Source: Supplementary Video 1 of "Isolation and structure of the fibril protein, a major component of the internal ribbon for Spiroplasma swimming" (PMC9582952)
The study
The authors work on Spiroplasma eriocheiris (type strain TDA-040725-5), a helical bacterium with no peptidoglycan layer that swims without flagella. They isolate an internal cytoskeletal ribbon and its fibril protein, and examine their structure mainly by electron microscopy. Light microscopy of live cells is used to look at cell shape.

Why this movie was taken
It introduces the swimming of living cells. No drug or mutant is mentioned for it. By the paper's methods, cells were grown in R2 medium, concentrated about 10-fold in phosphate-buffered saline with 20 mM glucose and 0.6% methylcellulose, and placed in a coverslip tunnel chamber. Imaging is phase contrast, without fluorescent markers; cells are dark on grey. Playback is real time; frame rate and duration are not stated. The stated area is 32 × 56 µm, but the first and last frames differ in magnification, so it is unsure which view this describes. There is no printed clock or scale bar.

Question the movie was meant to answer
How do the cells move, and what happens to their body shape as they do?

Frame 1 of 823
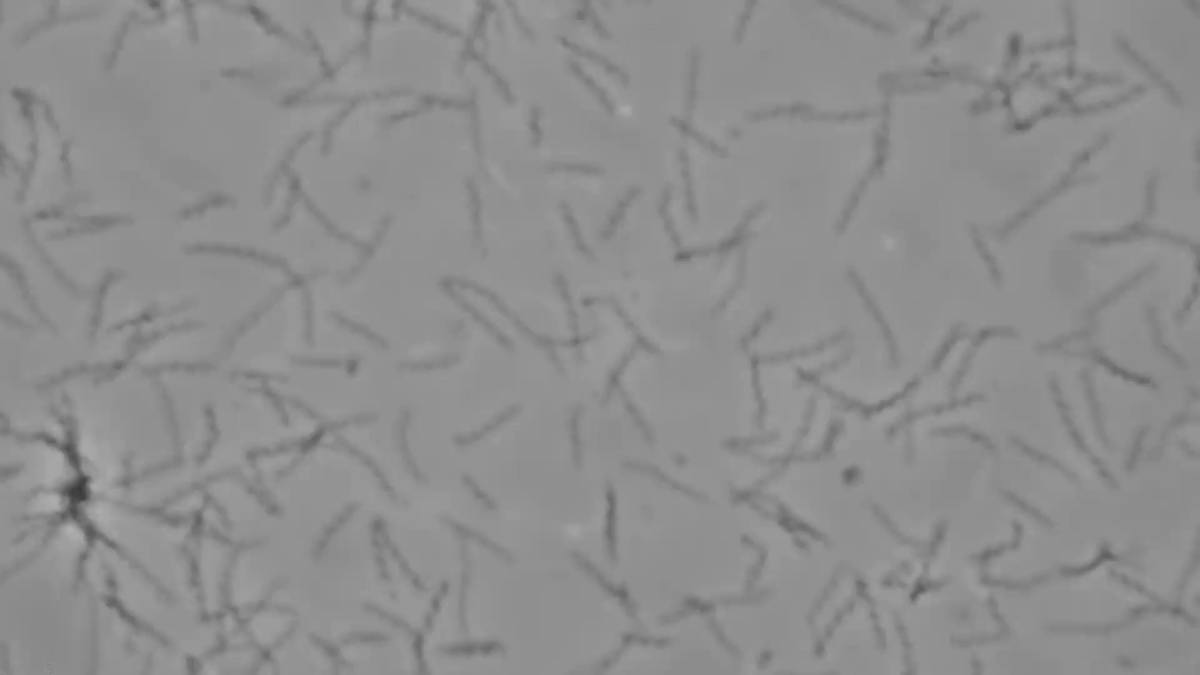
Each thin dark filament is a Spiroplasma eriocheiris cell, a wall-less bacterium whose membrane is held in a helix from within by a ribbon running along the cell's inner side. The ribbon contains fibril protein and, from other work, several MreB proteins related to actin. Without peptidoglycan or flagella, the whole body is the propeller: in earlier studies, part of the helix switches handedness near one end, and the kink where the two hands meet travels toward the other end. The body segments rotate as it passes, pushing the cell through the liquid. MreB is probably the motor that bends the ribbon, with fibril giving it shape and stiffness. The movie asks whether living cells swim this way; methylcellulose, which thickens the medium, generally helps such helical swimmers gain thrust, and glucose supplies fuel.

Here the population is crowded but mostly dispersed, with many single rods of fairly uniform thickness. The helical turns are hardly resolved at this magnification. Several cells are curved or sharply angled, which could be kinks, though crossing or end-to-end neighbours would look similar. Other cells have joined into branching networks and one dense star-shaped cluster with filaments radiating outward, probably adhering by their surfaces or ends. A single frame cannot show who is swimming.

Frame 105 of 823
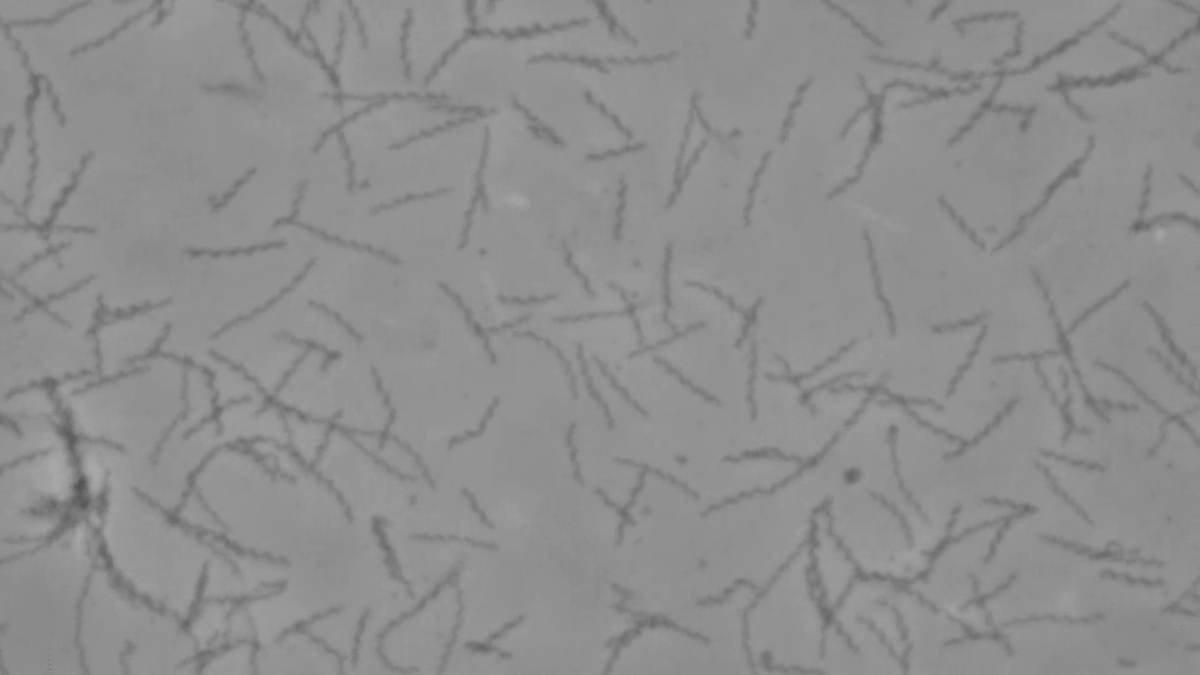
The cells are alive and changing position independently: neighbours slide, swing and bend in different directions, while a round particle among them stays in place, so flow or stage drift cannot explain the rearrangement. Sharper focus now resolves many bodies as fine zigzags, the side view of the helix. The smooth rods I described earlier were therefore largely out of focus, not beyond the magnification.

Most cells remain near their starting places, turning or shifting by about a body length or less. One near the centre is almost straight until 65, then bends at about mid-body at 67. By 71–77 the bend lies about a third from its upper tip, while its lower tip has pushed on by roughly a quarter of its length and met a neighbour. Its turns persist on both sides. This fits a kink running rearward as the internal ribbon changes twist. Further bends follow and leave a sharp jog at 105; handedness cannot be read here.

The star-shaped cluster is remodelling too: its core becomes less compact, its arms swing, and a chain reaching toward neighbouring cells separates late in the interval. Its contacts thus seem reversible, perhaps pulled apart by the members' own writhing.

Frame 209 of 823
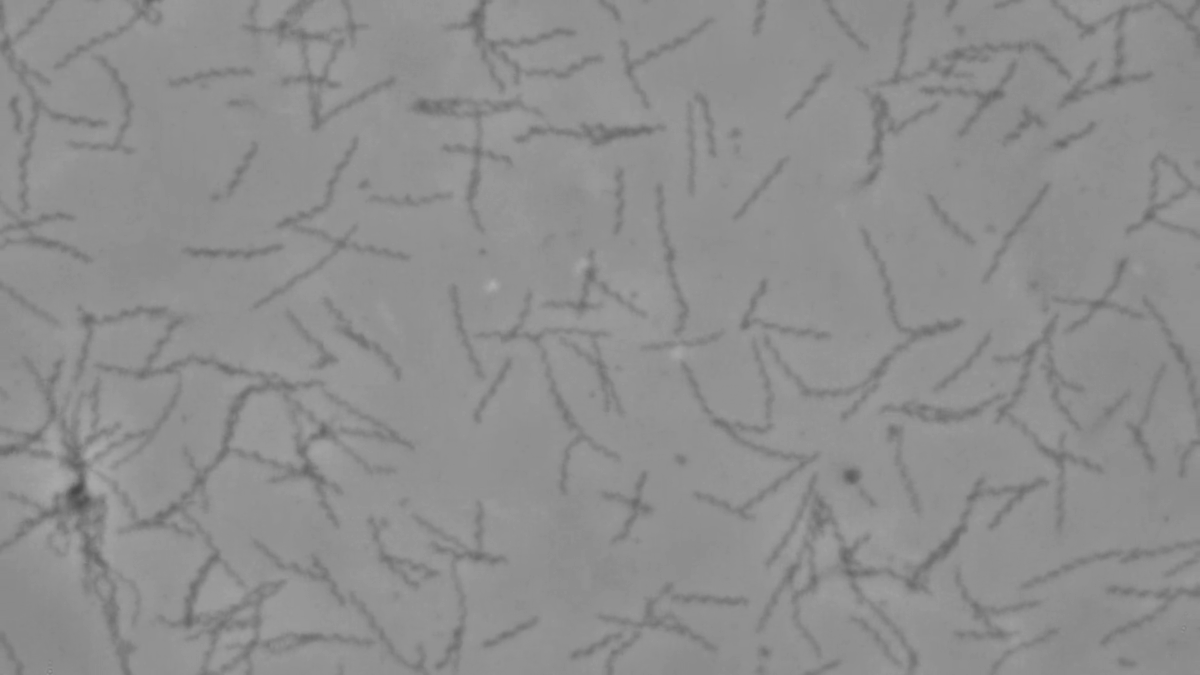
The cells keep writhing, and those in contact now pull one another about as linked groups. In the star-shaped cluster, the thick arm that curved toward its neighbours frays into separate helical filaments by about frame 140. Over the next few dozen frames the upright bundle above it splays into a fan, while the centre stays a dense knot. The cells thus seem held mainly near one end, with the rest of each body free to swing.

Beside it, joined cells bend at their junctions, almost enclose a polygon around frame 192, then open into a branched chain by 209. Such hinge-like contacts would fit sticky cell ends, though crossings could mimic some of them. The forces probably come from each member's ribbon-driven body changes.

Motility is uneven and comes in steps. One isolated cell above this network hardly moves yet keeps its zigzag, so its helix persists without net travel. A shorter cell above that one is bent at mid-body at 165, and by 167 lies straight again about a third of its length farther along its own axis. It then rests for some 35 frames before bending again at 205. A kink that crosses the body in a few frames would explain such a step.

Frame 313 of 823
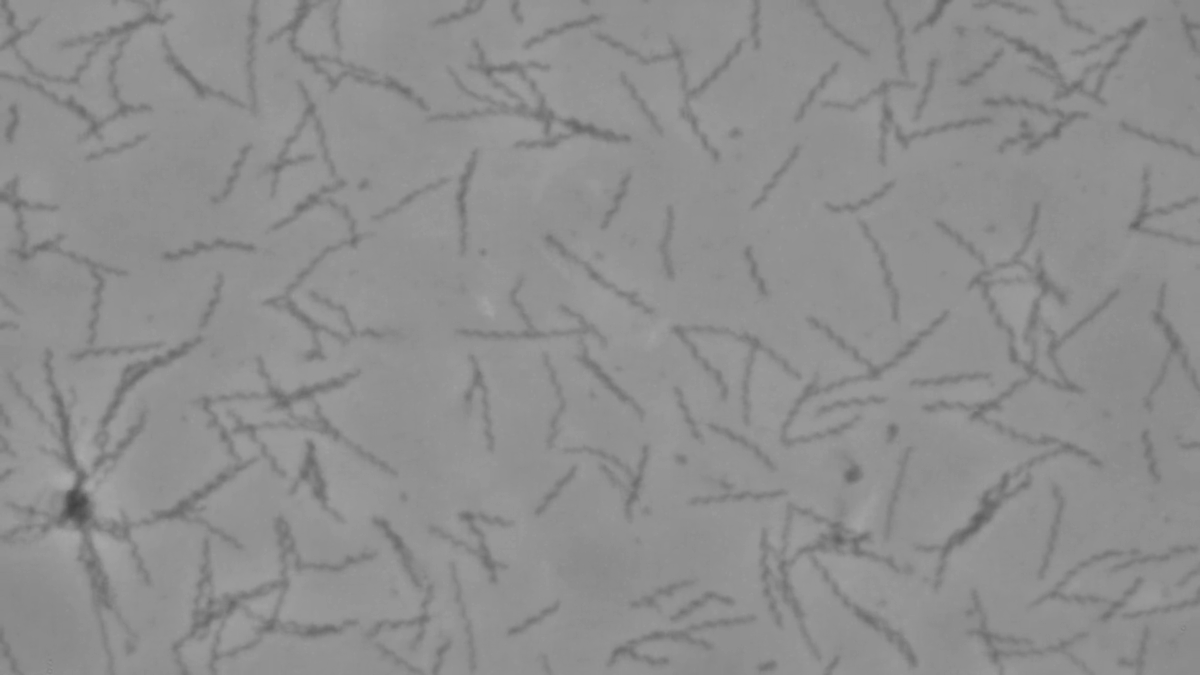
The cells keep trading partners, and contacts now run along their sides as well as their ends. In the star-shaped cluster, the upright fan closes into a tight bundle by about frame 244, so my picture of cells held mainly at one end was too simple. By 261 a chain arches from the cluster to the neighbouring network. Its far connection has opened by 278, and the freed members draw together into a thick double arm by 313. Within that network, a small knot of cells also becomes isolated. Away from the cluster, a long branched chain similarly condenses into a thick bundle.

Bending driven by the ribbon probably brings bodies into alignment and also pulls contacts apart; sticky surfaces, or crowding by methylcellulose, could favour side-by-side packing. The helical zigzag survives in resolved members, so bundling does not visibly erase cell shape. Isolated cells mostly turn or shift slightly. The short cell seen stepping earlier bends at 255–257 and again at 295, each time straight within about four frames and swung to a new angle. Its zigzag changes from coarse beads to a finer, smoother line at the first bend and back at the second, as if the whole helix switches between two states.

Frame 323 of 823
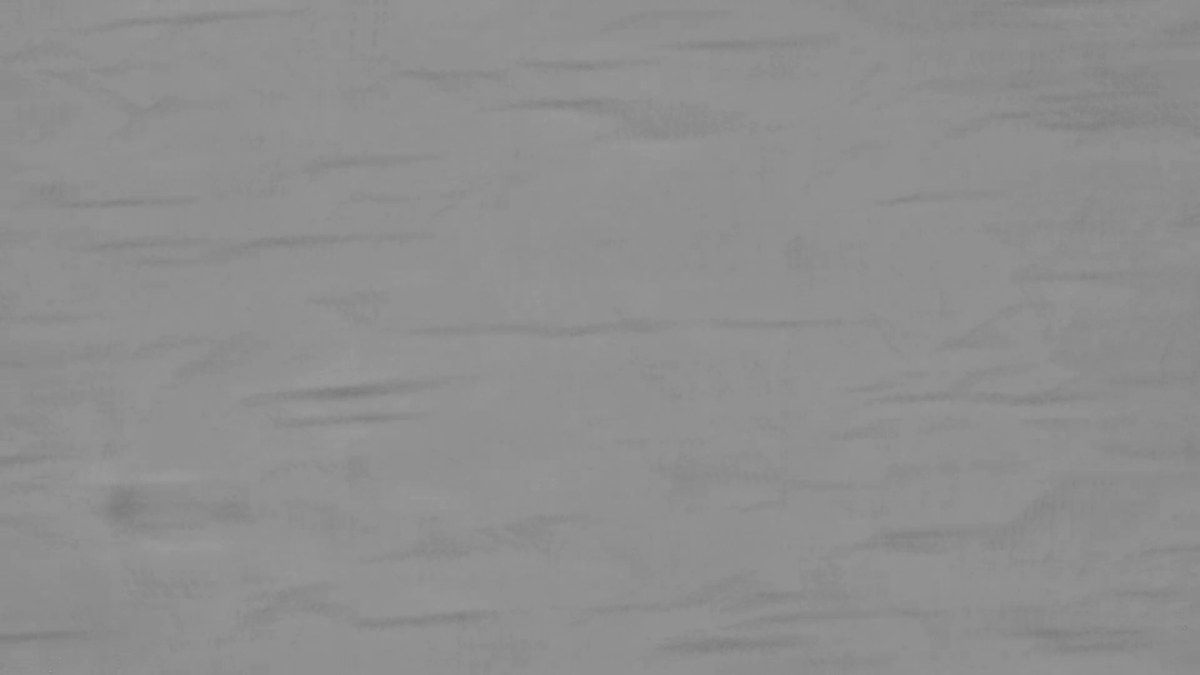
Up to frame 320 the cells keep writhing in place, and these closely spaced views show that their shape changes are fast. A cell hanging from the arm beside the star-shaped cluster slips lengthwise and goes from nearly straight to bent between 313 and 316. Over the same few frames an upright neighbour meets that arm from below, apparently making a new contact. In the adjoining network, two cells lying side by side part into a small loop near their tips at 315 as they swing, then lie close together again by 316. Bending this quick would fit local twist changes driven by the ribbon, and matches the steps of a few frames made by the short isolated cell earlier. The cluster's core and most isolated cells barely change.

At 323 everything, cluster included, smears along one axis. Cells swimming independently could not do this, so the stage is probably being moved, and this frame says nothing about cell shape or speed.

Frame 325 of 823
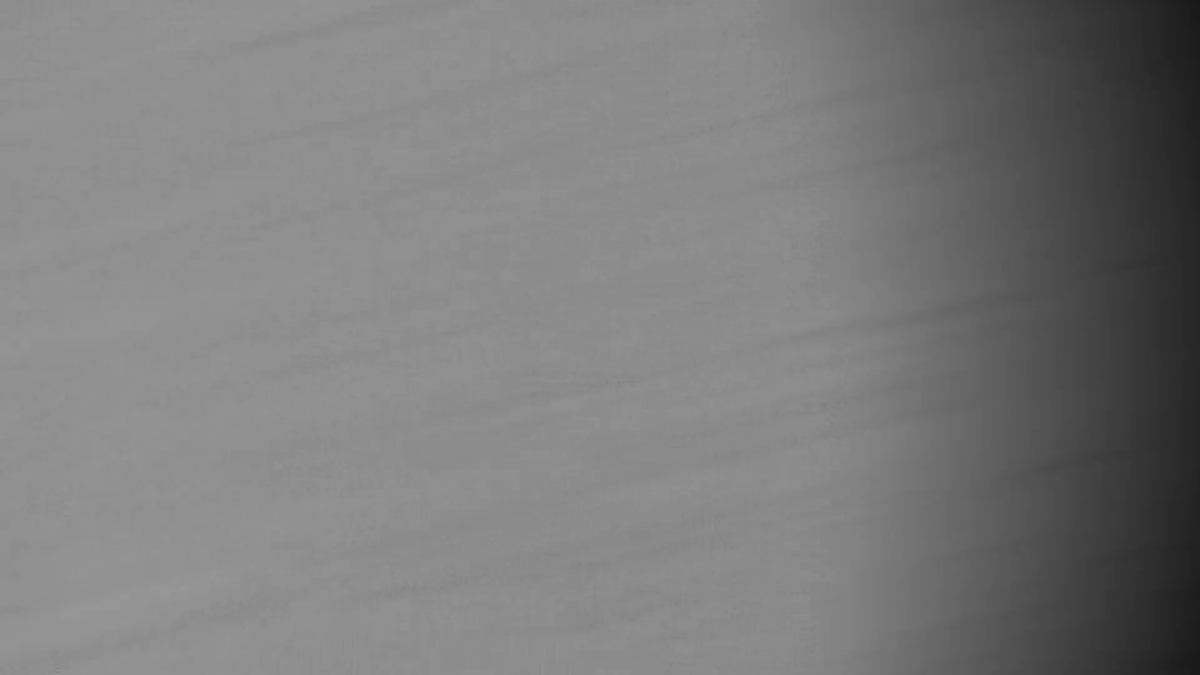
The cells themselves show no readable change here, because the view of them is being swept away. Every body is drawn into a faint parallel streak, and a shadow now covers one side of the field, so no helix, kink or contact can be followed. My earlier guess that the stage was being moved now looks less likely. Shifting the chamber alone should not darken one edge, whereas swinging one objective out of the light path would, and the movie's first and last frames differ in magnification.

The cells are probably still writhing in the chamber, but these frames cannot show it. If a higher-power view follows, single helices may be resolved well enough to test whether a kink travels along the body. Cells seen then should not be assumed to be the same individuals, nor their apparent size and speed compared directly with those seen so far.

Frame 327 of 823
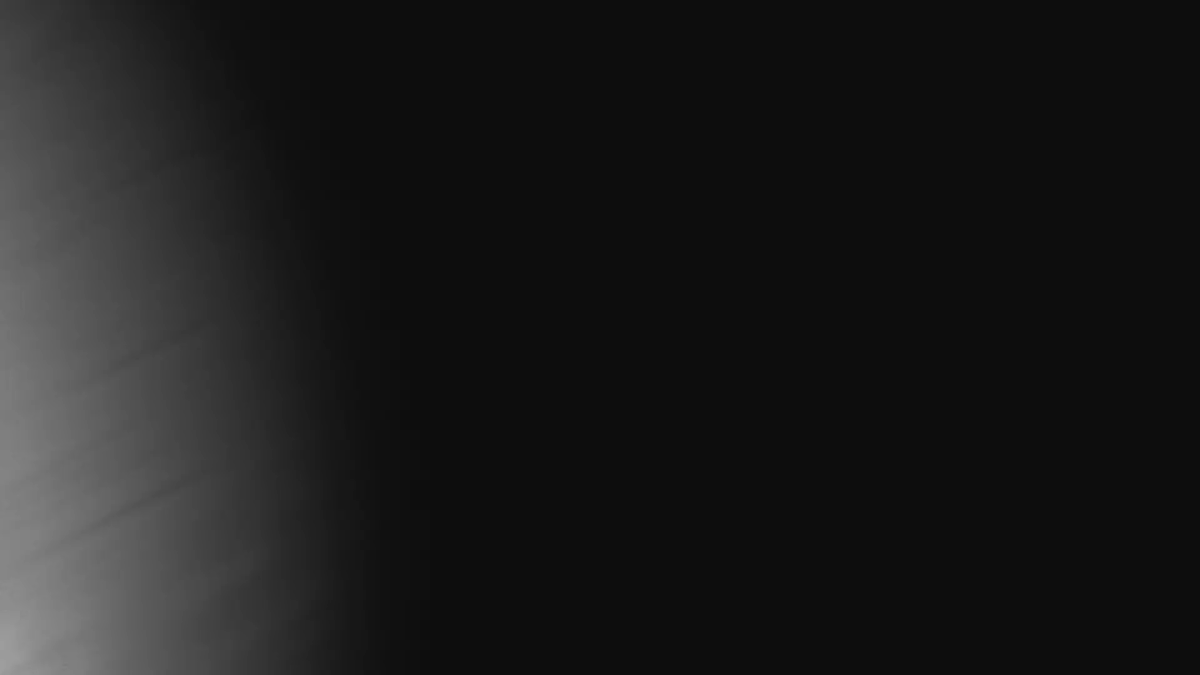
The cells give no new information here, because the light that reveals them is being cut off. In the two frames since 325 the shadow has swept over most of the field, and the few bodies still lit are only faint parallel streaks, with no helix, kink or contact to read. This steady advance strengthens the view that an objective is being swung out of the light path. The darkness says nothing about the cells' health, and they are probably still writhing on their glucose supply.

The lower-power view therefore seems to end with part of the question answered: cells bend quickly, keep their helical zigzag and remodel their contacts, but mostly travel little. Whether a kink runs along the body, as other work on Spiroplasma swimming describes, remains untested in this movie.

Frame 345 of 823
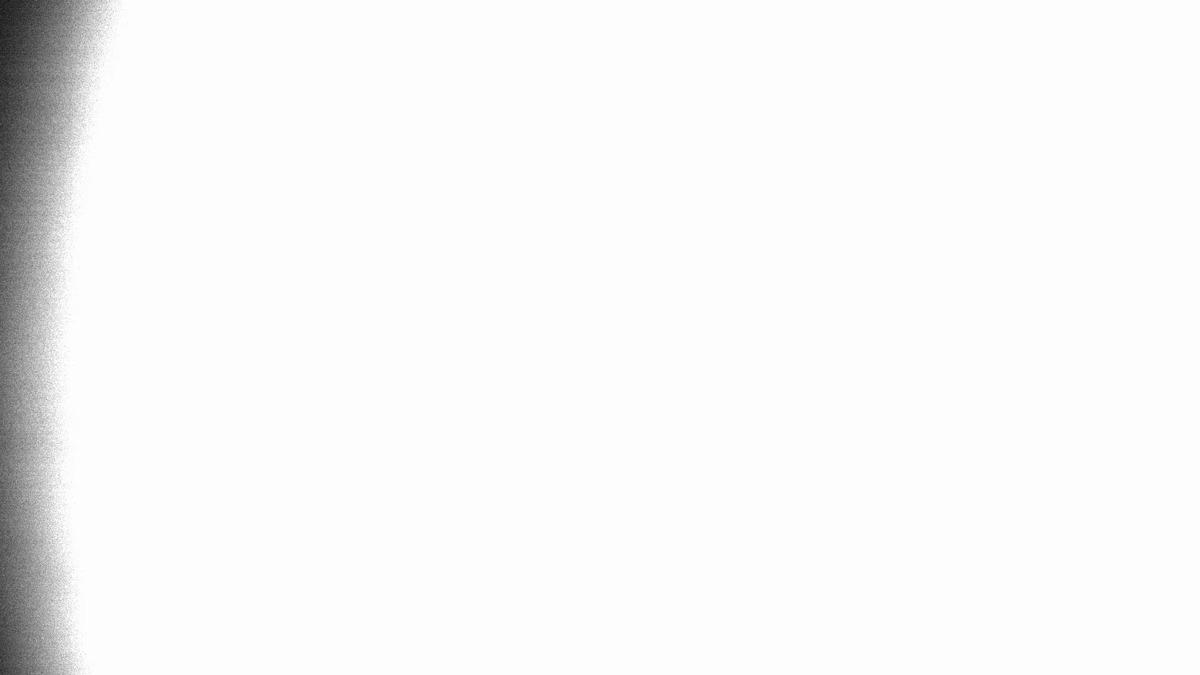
The cells cannot be read at any point in this interval, so it adds nothing about swimming or body shape. By frame 329 the last streaked bodies are lost in darkness. By 345 light has flooded back so strongly that it saturates nearly the whole field, leaving only a grainy, shaded rim. A Spiroplasma cell is so thin that phase contrast shows it only as a slight dip in brightness, which saturation would erase. The missing filaments therefore do not mean that the cells have left, lysed or lost their helices.

Darkness followed by returning light fits the objective change I suspected, with the optics or camera not yet settled, though nothing here shows which magnification comes next. The cells are probably still writhing in the chamber. The next useful evidence will be whether single bodies reappear with resolved turns, so that a kink can be followed along one.

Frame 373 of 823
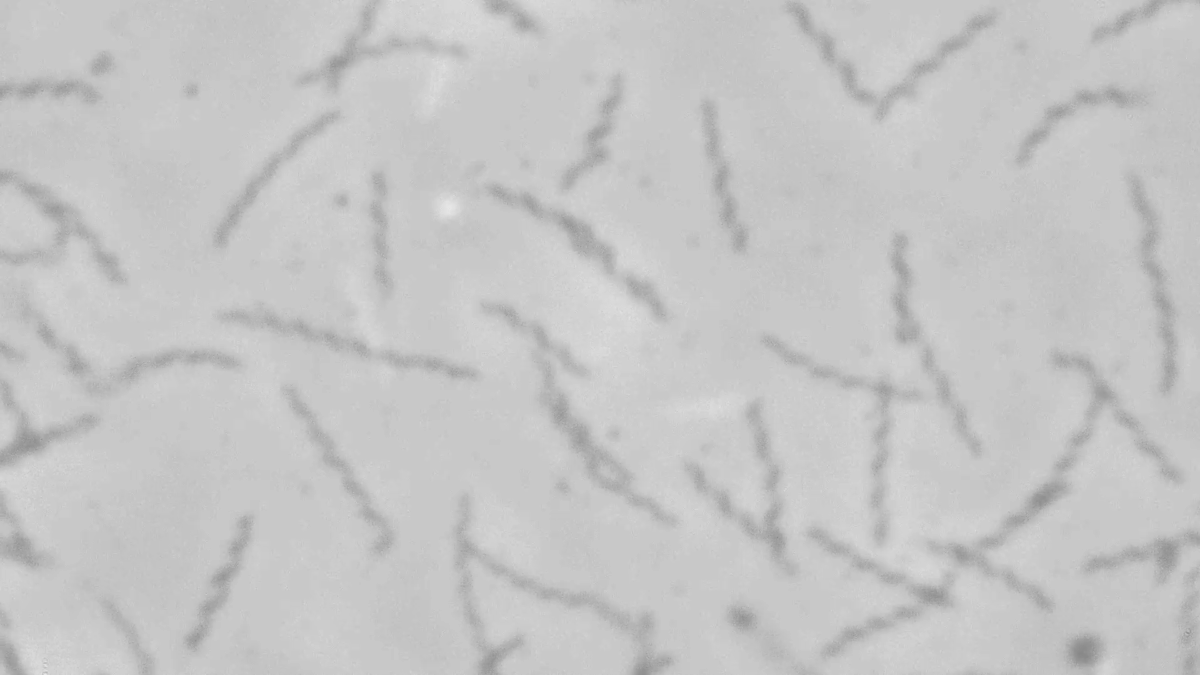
The cells are in view again, now large enough that many bodies show separate helical turns along most of their length. The internal ribbon is still holding the membrane in a helix, with no sign of the population having lysed. Pale helices already show at 369–371; before that nothing can be read, and these need not be the same individuals.

The turns are about 2.1 times farther apart than in the earlier view, as expected after an objective change. If the stated area describes that earlier view, the pitch is close to 0.8 µm, matching the value reported for this species (PMC5289999), and the shorter single cells here are roughly 3.5–4 µm long with four to five turns.

Turns persist through both straight and gently curved bodies, so the whole axis can bend without the helix unwinding; a few smooth ones are probably out of focus. Near the top, two helical arms meet in a sharp V. One arm's tip sticks out past the other at the corner, so this is more likely two cells touching or crossing than a kink in one. Elsewhere cells touch, cross or overlap in thicker stretches, but no dense star-shaped cluster is visible.

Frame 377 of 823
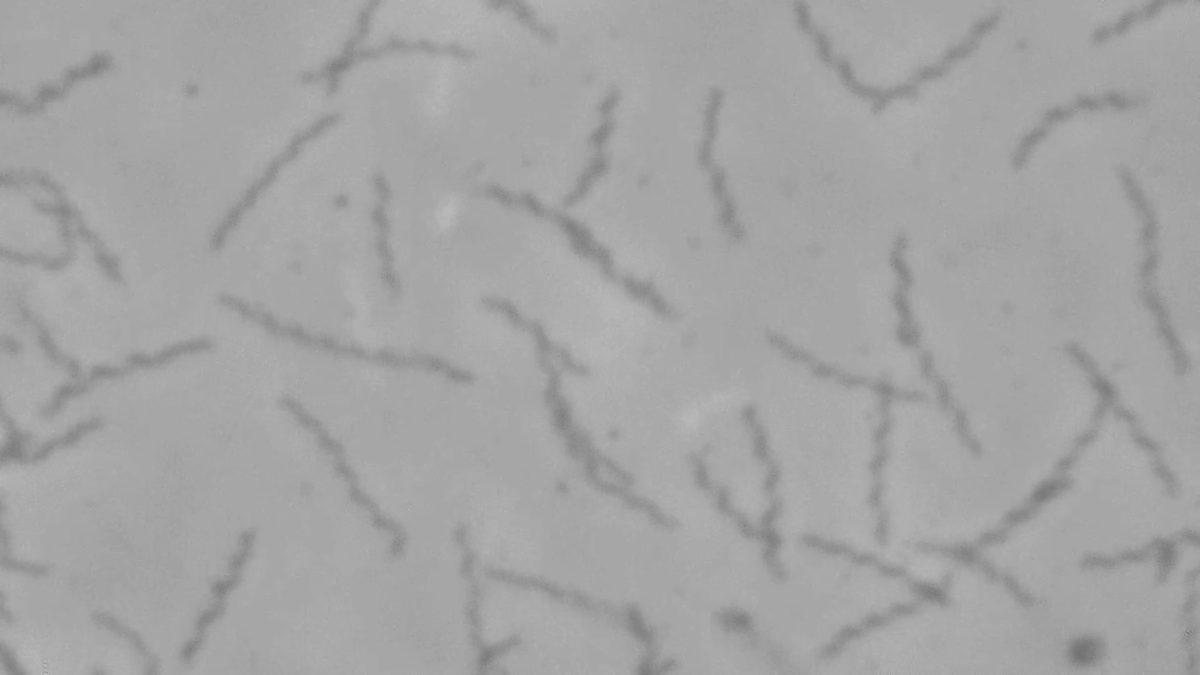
Single cells are now making the kind of shape change expected for swimming: a bend forms in part of the body while the helical turns persist on either side. The clearest is an isolated, nearly straight cell in the upper middle. It is bent about a quarter to a third of the way from its upper tip at 375 and nearer its middle by 376–377, while both tips advance upward by roughly a tenth of a body length. Above the bend the strokes of its turns slant one way, and below it the other. At a fixed focus, that is what two helices of opposite hand would show, so the bend is probably a true kink between them. Which part is left- or right-handed cannot be read.

At left, an arched cell slides lengthwise past its neighbour's tip, jogs at 375 and largely straightens by 376. Its bend lies near that contact, so ribbon twist and steric pushing are both possible. Small particles stay put, ruling out drift.

The sharp V begins to round into a U, but one arm's tip still projects past the corner at 377, so two touching cells remain the better reading.

